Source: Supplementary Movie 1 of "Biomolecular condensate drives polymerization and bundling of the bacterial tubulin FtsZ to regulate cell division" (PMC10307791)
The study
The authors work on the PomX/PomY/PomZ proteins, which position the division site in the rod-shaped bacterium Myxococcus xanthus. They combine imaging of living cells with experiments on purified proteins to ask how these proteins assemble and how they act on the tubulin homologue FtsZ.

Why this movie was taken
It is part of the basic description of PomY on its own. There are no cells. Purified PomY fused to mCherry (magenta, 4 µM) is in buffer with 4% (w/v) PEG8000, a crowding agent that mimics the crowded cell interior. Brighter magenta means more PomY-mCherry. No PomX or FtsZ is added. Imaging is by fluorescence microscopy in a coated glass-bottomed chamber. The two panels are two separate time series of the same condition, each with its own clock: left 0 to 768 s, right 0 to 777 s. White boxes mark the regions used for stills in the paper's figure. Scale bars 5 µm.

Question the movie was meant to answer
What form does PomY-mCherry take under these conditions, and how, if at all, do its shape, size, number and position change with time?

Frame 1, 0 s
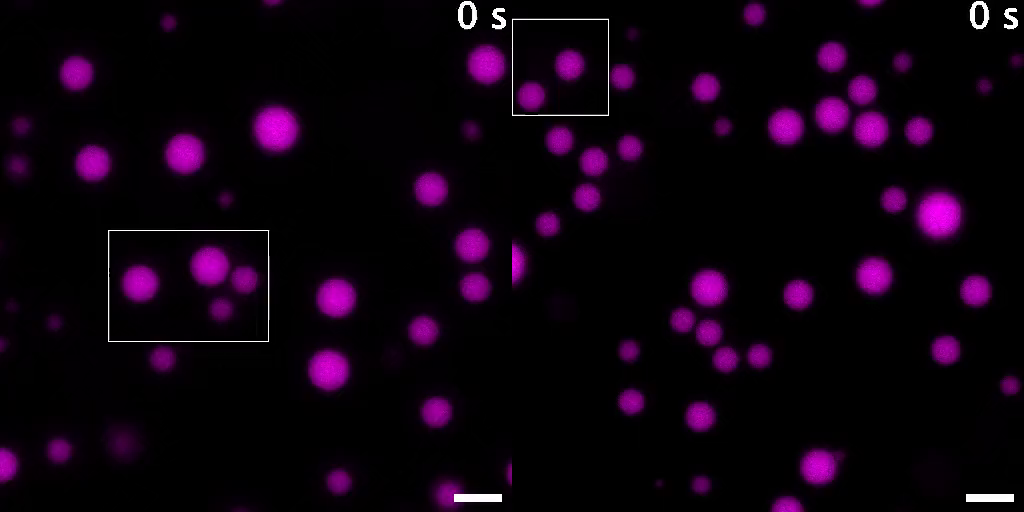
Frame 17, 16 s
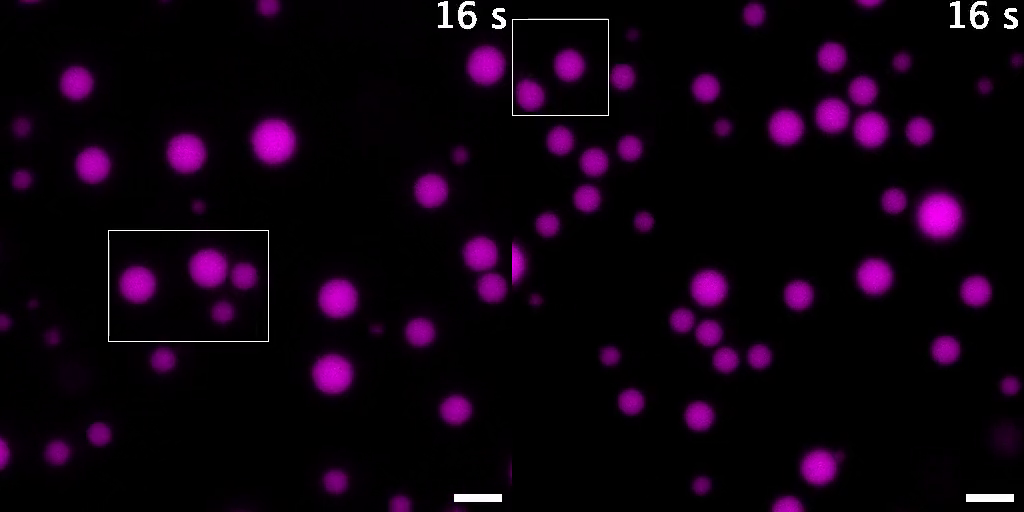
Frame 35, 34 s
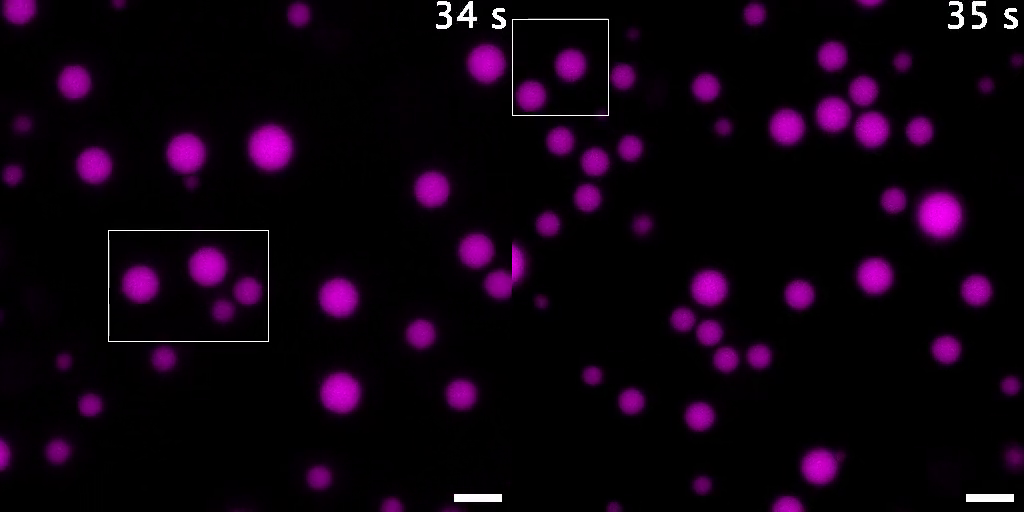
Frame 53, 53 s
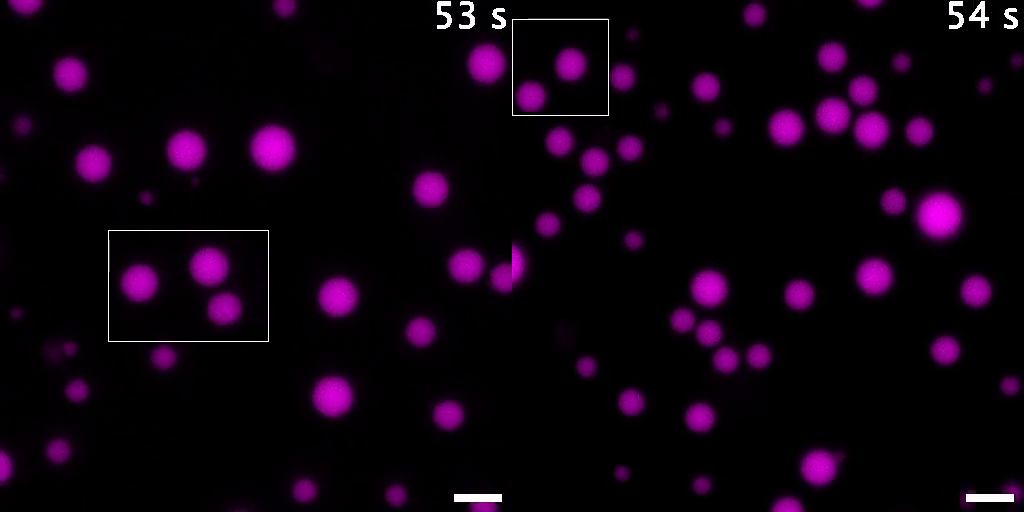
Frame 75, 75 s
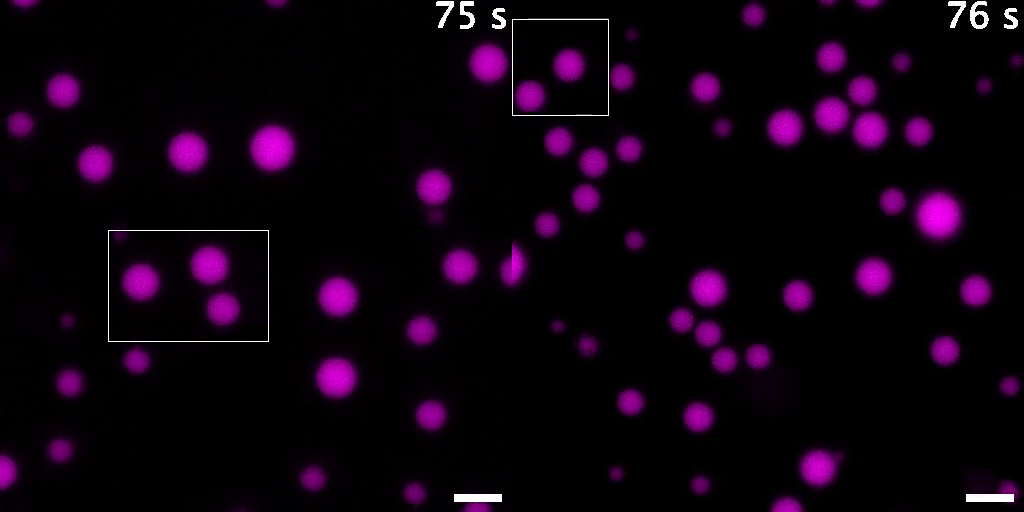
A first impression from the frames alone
Free PomY-mCherry droplets become pinned during the recording, apparently abruptly, and then stay pinned. The notes treat mobile and held droplets as two classes, but at least two droplets change class. The lower large droplet wanders about 2-3 µm until about 86-108 s. From about 108 s to the end, every sampled frame shows it in the same place within a few tenths of a µm. The medium droplet shifts by about 1-2 µm between many sampled frames until about 460-482 s, then stays within about 0.3 µm until it fuses near 755 s. Neither visibly changes size or focus when it stops. A gradual rise in viscosity should slow all droplets together, so separate stopping times with neighbours still moving suggest discrete adhesion (inference): the film under a droplet drains or ruptures and PomY contacts the coated glass. This would make the pinned fraction rise with time. It might also explain why the right series is almost immobile, if it was older when recording began. PomY wetting or sticking to a surface may bear on how it condenses on a PomX scaffold, but that link is speculative.

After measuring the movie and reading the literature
Free protein droplets suddenly become stuck in place
Twelve droplets of the bacterial protein PomY were seen to wander and then become trapped at one spot, most of them within seconds and at different times, as expected if they stick to the chamber surface, although the surface contact itself was not seen and two other held droplets came loose.

PomY-mCherry droplets in 4% PEG lie near a PLL-PEG coated glass bottom. The first reader proposed that free droplets abruptly become pinned and stay so. The tests that would show surface contact, reflection or side-view imaging and a comparison of coatings, cannot be run here, so the cause is inferred.

The free-to-held switch itself is real. After tracking every second frame and removing drift, I count 12 droplets that wander and then stop without a fusion at that moment, 3 on the left and 9 on the right. Ten of the 12 are compatible with a change of 8 s or less; two take about 16-32 s. The reader's medium droplet is a clean case: it wanders for 480 s and stops at 485-487 s without changing size or brightness. The reader's large droplet stops mainly near 75-80 s, in more than one step, and a ramp of up to 64 s is not excluded. Freely diffusing simulated tracks never became this confined.

The stops are scattered over about 29-723 s. On the left, droplets still free do not slow with time, so thickening of the medium does not explain the stops there. On the right the trend is downward but rests on six droplets and is not significant. No neighbour touched the droplet at any of the 12 stops, though some were about 1 µm away. Adhesion to the coated surface fits best. Two right-hand droplets brightened as they stopped, perhaps settling into focus.

Two parts of the account need narrowing. The 12 droplets did stay held, but two others came loose. The third droplet in the left box sat still for about 180 s, let go near 240 s and then fused with its neighbour, so a fusion highlighted in the movie followed a release. The pinned fraction rises only slightly, and 'older' cannot be tested for the right series. Its free droplets diffuse about as fast as those on the left but stick several times more often, and held droplets jitter less: 0.026-0.071 µm in 33 of 33, against 0.08-0.19 µm in 9 of 10 on the left. With one field each, this may be the surface, the droplets or the sample.

Other movies are sampled too slowly. The source paper shows fusion and sedimentation; I found no pinning analysis in its text, Figs. 3 and 8 or Supplementary Fig. 6. Condensate adhesion and tethering on passivated glass are known. What remains is the timing of single stops and two releases: a clean but mainly technical new case, warning that droplet counts and fusion rates in such chambers partly reflect the surface.

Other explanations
1. Gradual viscosity rise of the medium (about 2%). For: right D*R trend, n = 6, p 0.16. Against: ramps of 64 s or more rejected in 11 of 12; asynchronous stops; left free droplets do not slow.
2. Drift, focus or tracking artefact (<2%). For: two droplets brighten at the stop. Against: drift about 0.3 µm and corrected, held neighbours steady, no duplicated frames.
3. Arrest by fusing with a held droplet (real for track 51, area x1.58). Against as the general cause: none of the 12 listed stops has a fusion at the stop, though they were selected that way; 5 of 8 automatic left events were linked to fusion, edge or jolts.
4. Caging by or contact with a neighbouring droplet (about 5%). For: four stops lie within about 1.4 µm of a neighbour's edge. Against: the gap to the nearest tracked droplet was 0.81-6.76 µm in all 12; out-of-plane neighbours are not seen.
5. Ageing that makes droplet surfaces stickier (about 25% as a contributor, compatible with adhesion). For: the Methods mention ageing of PomY condensates. Against: late fusions still occur and free droplets persist.

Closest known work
Nearest: PMC11145189 (opened in passages). It reports unwanted adhesion of condensates to mPEG/BSA-passivated glass, free movement and rotation on Pluronic-passivated glass, immobilisation by anchors, and smaller condensates when mobility is lower. Same: surface adhesion sets condensate mobility. Different: engineered anchors, other proteins; no spontaneous free-to-held step in the passages read.

PMC12262706 (opened in passages): deliberate tethers suppress Brownian motion of FUS condensates, which stay round. Different: no capture timing.

PMC5491521 (opened in passages): bacteria on glass show confined motion with slowly rising MSD from several reversible tethers. Different: bacteria.

Left as new: timing of 12 individual, unplanned stops and 2 releases for PomY on PLL-PEG glass, and the difference between two series. Searches in checks gave nothing closer.

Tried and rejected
Shared slowdown on the left rejected; on the right n = 6 is too few. Drift and duplicated frames rejected. Noise as the source of left jitter judged unlikely: step correlations are 0.23 or less and the same pipeline gives about 0.03 µm on the right. Universal permanence rejected by tracks 74 and 51. Track 5's 'release' at 674 s is a fusion jolt. Automatic counts (8 left, 9 right) were audited: left 5, 51, 74, 75 and 93 are linked to fusion, edge or re-anchoring, right 92 is fusion relaxation, and right 123 was added from a check. All-abrupt claim narrowed: 81 and 100 are slower, 52 uncertain.

